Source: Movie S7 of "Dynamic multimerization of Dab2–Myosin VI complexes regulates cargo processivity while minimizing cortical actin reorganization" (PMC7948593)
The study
The authors use purified proteins, with no cells in this assay, to ask how the way myosin VI is dimerised and attached to cargo affects its movement and the actin it moves on. One test is a "minimal actin cortex": biotinylated actin filaments bound through neutravidin to a supported lipid bilayer on glass.

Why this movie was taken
It is one of a pair of two-colour movies comparing truncated myosin VI made as a forced dimer or as a monomer. This one is the monomer (pig myosin VI HMM, lacking the cargo-binding domain and the leucine zipper that forces dimerisation). Green is Alexa 488-labelled actin; red is Cy3-labelled myosin VI; the channels are merged in a single panel. Imaging was by TIRF microscopy. The general assay uses 2 mM ATP and 200 nM motor, but the monomer's values are not stated separately. No clock or scale bar is printed; the frame interval of this two-colour movie is not stated.

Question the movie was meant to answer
With the monomeric motor present, what happens over time to the arrangement of the actin filaments and to the distribution of the myosin?

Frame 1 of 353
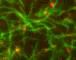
This is a cell-free actin cortex. Biotinylated actin filaments are held through neutravidin on a fluid lipid bilayer, so, unlike filaments stuck to glass, they can probably slide, bend and gather if something pulls on them. The motor is myosin VI, known from other work to move toward actin's pointed (minus) end, opposite to most myosins. Here each truncated molecule has one head and no cargo-binding domain. It should bind actin, make its ATP-driven stroke and let go, with no second head to keep it on the track or bridge two filaments. A forced dimer could do both, so the movie asks whether single heads can still reorganise the network or concentrate themselves within it.

At the start, the actin is a loose, open mesh of curved filaments running in several directions. Brighter, thicker strands near the centre, where several converge, are either overlapping filaments or small bundles; heavy compression prevents telling them apart. Myosin signal is mostly weak and spread out, with a few compact spots, some overlapping actin signal. Those spots could be several motors gathered on filaments or protein aggregates. No asters or dense actin foci dominate the field, but one frame cannot show whether motor activity has already shaped this arrangement.

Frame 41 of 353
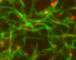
The actin mesh largely keeps its architecture while the myosin on it turns over. The curved central strands stay in nearly the same places, and the open gap below them does not close. The small changes are local: the end of the diagonal strand looks more compact where it meets the centre, and right of centre the thin arched filaments seen at first give way, by about frame 41, to a straighter strand reaching inward. Thermal bending of loosely tethered actin or weak motor pulling could each explain this.

The upper-edge and left-margin foci persist. A focus on the actin just below the central junction is brightest around frames 19–30 and has lost more than half its signal by 41; the lower-left one also dims, and a new one appears at the right margin by frame 33. That suggests binding and release, although dimming alone could also be bleaching. A focus need not be a cluster: the same kind of monomer gives countable single spots in TIRF elsewhere [PMC8908270], and nothing here calibrates brightness. An unanchored single head has nothing to pull against, so its stroke should transmit little force between filaments. The mostly stable mesh fits this, but the interval may be too short to tell.

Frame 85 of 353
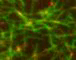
Myosin VI monomers are now showing up more along the densest actin, while the mesh itself keeps its layout. Motor signal joins actin on the upper diagonal strand and at the central junction by frame 78 and is still there at frame 85. More binding sites where filaments overlap could explain this without directed transport. Elsewhere binding looks brief: a bright focus sits on the strand right of centre at frame 63 and is gone by frame 70, and the right-margin focus is lost by frame 56. The lower-left focus stays put throughout, so it may be an aggregate or a stuck cluster.

The actin changes are local. The arched link from the centre toward the upper right fades late, and the central strand now seems to run into the strand on its right, which has become more distinct. Filaments probably slid or swung into alignment, by thermal motion or weak collective pulling, though some may simply have left the TIRF field. The open gap below persists, so there is no network-wide contraction.

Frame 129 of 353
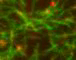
Single-headed myosin VI keeps exchanging on the actin without building up anywhere in the mesh. Its enrichment on the densest actin proves temporary: motor signal has left the central junction by frame 92 and has not returned by 129, while on the upper diagonal strand it comes and goes, with one sharp burst at 118–120. The strand right of centre also loses its motor signal, more gradually.

New foci bind briefly. One on the faint filament crossing the open gap is brightest at frame 100 and gone by 110; a bright one at the lower-right actin junction lasts only from 112 to 115; another, beside the upper-right arm, lasts from about 110 to 123. Most switch on and off within a frame or two. These fit short-lived attachment of single units, whether one head or a small cluster, although unbinding and bleaching look alike here. The upper-edge and lower-left foci persist, so they are either much longer-lived or steadily replenished.

The actin junctions and the gap stay put. The right-hand strand loses about a quarter of its contrast while the diagonal strand loses little, so it probably loosens locally; a slow blurring of the whole field adds to this. Motors that let go independently, with no link between filaments, would be expected to produce little sustained contraction.

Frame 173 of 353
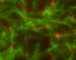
Single-headed myosin VI keeps redistributing while the actin mesh holds its layout. The long-lived lower-left focus dims by frame 144 and is gone by 166, so it was not a permanent aggregate; the neighbouring focus at the left margin is lost earlier, around 141. Gradual dimming could reflect piecemeal detachment of several motors, bleaching or the slow loss of focus described below. New foci appear meanwhile: one lands abruptly at the upper end of the left-hand vertical filament at 135, dips near 150, brightens again at 153–156 and drops at 157; one near the lower-right junction arrives at about 134 and stays; and one on the thin filament right of the gap arrives at 164 and is still there at 173. Neither bleaching nor blurring can explain these arrivals, so motors are still landing from solution or moving in; without a continuous track between sites, transport cannot be inferred.

The actin everywhere loses sharpness, which means focus is drifting, so the further fading of the short strand right of centre cannot be read as unbundling on its own. The central junction and open gap remain, consistent with unlinked heads binding actin without sustaining contraction.

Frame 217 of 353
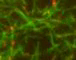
Single-headed myosin VI gathers strongly but only temporarily at the central actin junction, the clearest accumulation so far. Motor signal there is modest at frames 180–190, rises about fivefold within two frames by 192, holds level until about 199, and disappears between 210 and 212. Its dip at 204–206 coincides with blurring of the whole field and reverses when focus returns at 207–208, so motors did not leave gradually. The actin junction and its converging strands outlast it, so local enrichment does not collapse the actin into a focus. Abrupt arrival and loss suggest one unit, a single head or a cluster, rather than slow recruitment; the loss could be detachment or bleaching.

Exchange continues elsewhere. The focus right of the gap is gone at 174, the one near the lower-right junction finally leaves at about 214 after some eighty frames, and a new one holds partway down the left vertical filament from 213. The upper-edge focus persists.

Refocusing also restores the filament bordering the gap, so that is not new bundling. The strand right of centre does not recover with it, so its thinning is at least partly real. The gap remains open, again showing no sustained contraction.

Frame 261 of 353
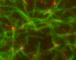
Single-headed myosin VI keeps returning to particular actin sites without holding most of them. The upper end of the left vertical filament is now a lasting site, occupied at almost every time and brighter from about frame 236, perhaps because several filaments meet there or a cluster is retained. Farther down the same filament, motor signal drops sharply at 226. Another focus peaks near its base at 242 and fades by 251; motor then reappears at 254–261 on the spot where the lower-left focus had been lost. This could look like a motor stepping across, but the gap of several frames and the lack of a continuous path make separate landings more likely.

Brief foci also bind at the lower edge of the gap (221–226), at the end of the curved strand right of centre (flickering, 237–244) and below the central junction (251–256), each leaving the actin in place.

The actin strand right of centre slowly regains much of the contrast it had lost, while the neighbouring diagonal strand stays constant, so filaments probably slide or swing back together there. The gap remains open, so the repeated binding still produces no visible network contraction.

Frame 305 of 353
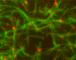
Single-headed myosin VI continues to visit actin briefly, and the mesh keeps its layout. The motor that had returned to the lower-left site is lost by frame 268, while the one at the upper end of the left vertical filament stays bound throughout. A bright focus lands on the short filament projecting into the gap at 296, loses about half its signal at 303 and is weak by 305. Another, above the central junction, lands in the same frame, flickers and has gone by about 304. At the tip of the strand right of centre, weak motor signal is present at 283–287, absent at 290 and 298, and back at 305, so the site is probably reoccupied.

The upper-edge focus fades around 268–276 and returns strongly by 298, so it is not simply a fixed aggregate; rebinding or a focus change could explain this.

The actin strand right of centre is again nearly as distinct as before it thinned, and it keeps the same shallow slope relative to the central strand within a few degrees. Its recovery without motor accumulating steadily on it favours passive sliding or swinging of tethered filaments, though weak pulling is not excluded. The junction and gap remain, with no sustained contraction.

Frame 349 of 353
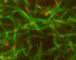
Single-headed myosin VI ends the movie as it began, exchanging on actin without building a stable accumulation. The upper end of the left vertical filament, long occupied, empties by frame 323, is bright again at 332–335 and nearly clear by 349, so repeated binding fits better than a retained cluster, though focus flicker could contribute. On the strand right of centre, motor signal spreads from the tip along a short actin segment by 312, is strongest from about 332 to 343 and fades by 349. Several heads occupying one filament could produce this; movement along it cannot be resolved. The gap focus is lost at 307 and the upper-edge focus is weak by 349, while new signal appears on the upper-right actin arm from about 342.

The right-hand strand keeps its place, contrast and slope while motor gathers on it and leaves, so this local loading does not visibly move or bend the actin. The junction and gap survive, with no asters or lasting contraction, as expected if unlinked heads cannot sustain tension between filaments.

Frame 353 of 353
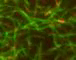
Single-headed myosin VI is still landing on actin in the last frames. The strand right of centre, whose motor signal had faded by 349, gains a little at 351 and then a strong focus along its outer part at 353, absent at 352. A rise within one frame means a unit bound at once rather than accumulating gradually, but it cannot tell one labelled head from a cluster or several heads; no focus is seen travelling there along the strand. Repeated use of this segment suggests accessible binding sites. The movie ends before release could be seen, and compression blurs how far the motor extends. Meanwhile the focus low on the left vertical filament weakens, while signal on the upper-right actin arm stays, slightly dimmer.

The actin junction, converging strands and gap do not move appreciably. Across the movie, then, motor sites turn over on a mesh that only fluctuates locally, consistent with single heads lacking the link needed to pull filaments together, though this movie alone cannot prove that cause.

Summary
This cell-free cortex tests whether single-headed myosin VI can reorganise actin tethered to a fluid lipid bilayer. Each head should bind, stroke and release on its own, with no partner head to bridge filaments; the same kind of monomer is nonprocessive on single filaments in other work [PMC8908270]. At frame 1 the actin is a loose mesh of strands converging on a central junction above an open gap, and myosin is mostly diffuse with a few foci. Motor signal then turns over. It is briefly enriched on the densest actin at about 67–85, and a much stronger accumulation at the junction arrives within two frames by 192 and is gone by 212. The lower-left focus is lost by 166 and its site is reoccupied at 254–266, while the upper end of the left vertical filament is held for most of 135–322. The outer strand right of centre, bright with motor at 62–68, regains it from about 305 to 349 and again at 353. The main actin change is in that strand: it joins the central strand by about 50–60, thins by nearly half by 170–215 and re-forms by about 275. Focus drifts until 206 and is restored at 207–208, which accounts for much of the general fading between. All four quarters of the mesh shift together by nearly the same amount, so the slow sideways motion is almost certainly stage drift rather than motor-driven flow.

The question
Largely answered for this field. With the monomer, the actin keeps its overall arrangement: the junction, converging strands and gap are recognisable at frames 1, 85, 217, 305 and 353, with only local realignment and no asters or network-wide contraction. Myosin stays dispersed with foci that come and go (junction, 192–210; gap filament, 296–306; right-hand strand, 353), and none grows steadily. The brightest twentieth of the field holds about 10% of the motor-channel signal at the start and 9% at the end. In the paired dimer movie that share is about 26–29%, motor and actin share one dense core, and loose actin beside it is drawn in; a wide-field dimer movie shows a mesh breaking into many asters. This contrast supports the need for linked heads but does not prove it: the dimer field already holds an aster at its first frame, and matched motor concentration, frame interval and display scaling are not stated. Rates cannot be given, and compression hides fine bundling.

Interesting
First, motor returns to a few actin sites, notably the left filament's upper end, the old lower-left spot and the outer right-hand strand. These could be overlaps, filament ends or adhesive spots. I am fairly sure of the recurrence but unsure of the cause; polarity-marked filaments and maps of binding sites would help.

Second, many foci switch on and off within one or two frames, last from 4 to about 80 frames, and are similar in brightness to within about twofold. They may be single labelled heads or clusters of similar size. A single full-length motor stays bound for 0.83 s in an optical trap [PMC8908270], so if frames are about a second or more apart, the longest foci are not single strokes of one head. My confidence in the stepwise behaviour is moderate to high, in its meaning low. The frame interval, photobleaching-step counting and mass photometry would test it.

Third, the strand right of centre assembles, thins and re-forms at the same place while the diagonal strand next to the junction changes far less. It does not recover when focus is restored but only gradually afterwards, so the change is probably real. This may be thermal sliding of loosely tethered actin or weak motor pulling; motor coverage does not consistently precede it. No-motor and no-ATP controls, with drift-corrected filament tracking, could separate these.

